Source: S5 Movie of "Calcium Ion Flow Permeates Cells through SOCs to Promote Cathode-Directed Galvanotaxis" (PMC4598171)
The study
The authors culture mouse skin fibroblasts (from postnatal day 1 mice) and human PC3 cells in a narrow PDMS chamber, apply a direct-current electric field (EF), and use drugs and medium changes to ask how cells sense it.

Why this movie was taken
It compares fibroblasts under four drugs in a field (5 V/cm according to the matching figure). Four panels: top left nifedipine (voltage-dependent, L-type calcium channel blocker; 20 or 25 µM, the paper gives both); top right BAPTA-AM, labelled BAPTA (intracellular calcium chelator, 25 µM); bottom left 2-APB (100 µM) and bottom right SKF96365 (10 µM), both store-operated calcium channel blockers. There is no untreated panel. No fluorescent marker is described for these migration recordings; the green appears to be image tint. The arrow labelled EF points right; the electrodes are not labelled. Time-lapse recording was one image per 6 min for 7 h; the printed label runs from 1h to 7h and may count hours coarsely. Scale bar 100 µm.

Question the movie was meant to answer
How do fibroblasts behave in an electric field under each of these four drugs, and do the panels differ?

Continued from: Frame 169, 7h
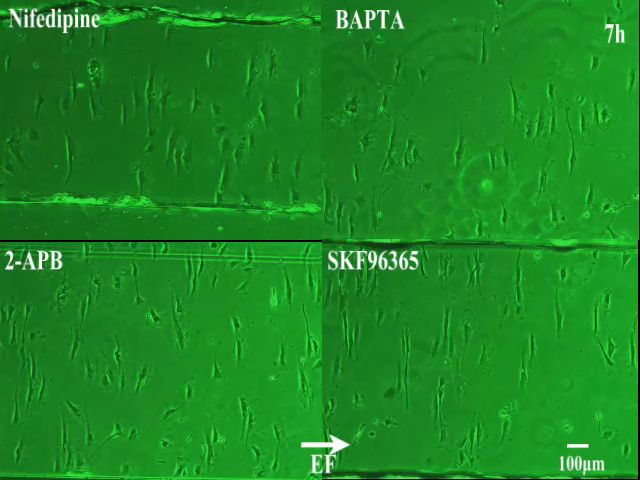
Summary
A fibroblast crawls by pushing out an actin-driven edge, gripping the substrate, and using myosin to pull in older attachments. The field probably biases this cycle through membrane voltage or displaced membrane proteins. At the start the cells pointed many ways. They then turned across the field under all four drugs, pulling in processes along it: nifedipine cells first, SKF96365 cells last. By 5h more than 85% of cell outline in every panel lay steeply across the field, an axis kept to the end.

Travel overlapped with turning. Nifedipine cells moved in the arrow's direction from the first hour and BAPTA and 2-APB cells from the second, at a slow, fairly steady pace; apparent pauses were intervals of six minutes or less. Over the last 5.5 hours, 20 or so tracked cells per panel moved by a median of about 62 µm in nifedipine (16-160), 48 µm in BAPTA (0-125), 26 µm in 2-APB (2-88) and 12 µm in SKF96365 (-13 to 41). One nifedipine cell and two BAPTA cells divided, and two SKF96365 cells probably did, so none of these drugs stopped the basic shape machinery.

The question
Largely answered for the comparison between drugs. Fibroblasts under all four turn across the field, which shows on comparing the first 1h frame with the 2h, 5h and 7h frames. Their travel differs: nifedipine and BAPTA cells clearly creep in the arrow's direction, 2-APB cells about half as far, and SKF96365 cells hardly at all. Cumulative positions from 2h to the last frame show this best.

This movie has no untreated panel, but the same study's untreated movie at 5 V/cm does. Those cells also turn broadside and move in the arrow's direction, described there as cathodal, by a median of about 39 µm between 2h and 7h. Nifedipine and BAPTA cells are therefore no slower, while 2-APB and SKF96365 cells fall short. The recordings are separate, with one chamber each. Drug block is unmeasured, and without a field-free panel the field's part in the turning is inferred. The SKF96365 panel also brightens abruptly near the end of 2h, so the speed of changes there is unreliable.

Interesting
1. SKF96365 cells end as strongly aligned as any, yet barely travel. Axis and directed movement may need different steps, perhaps with a store-operated channel serving mainly the second. The separation is fairly sure, its cause is not: SKF96365 also blocks other channels, including L-type calcium channels in heart cells (PMC4908495). Nifedipine cells travel well, so L-type block alone is an unlikely explanation. Orai1 or STIM1 knockdown, tracked with and without field, would test it.

2. Cells advance broadside, without turning their long axis into the direction of travel, with or without drug. A flank may act as the front while electrode-facing ends are kept short. The movement is clear, the mechanism is a guess; fibroblasts in the study's ROCK-inhibitor movie still turn, so Rho-kinase contraction may not be needed for the axis. Imaging actin, paxillin and myosin in living cells during field reversal would show whether the protruding flank switches.

3. Cells that round up to divide, taking about half an hour from rounding to two bodies, rebuild the perpendicular axis as daughters, even under BAPTA. The axis might be set afresh or remembered through old adhesions and retraction fibres. Division is clear in nifedipine and BAPTA and probable in SKF96365, but cases are few. Nuclear and adhesion markers, with the field rotated during rounding, would distinguish these.

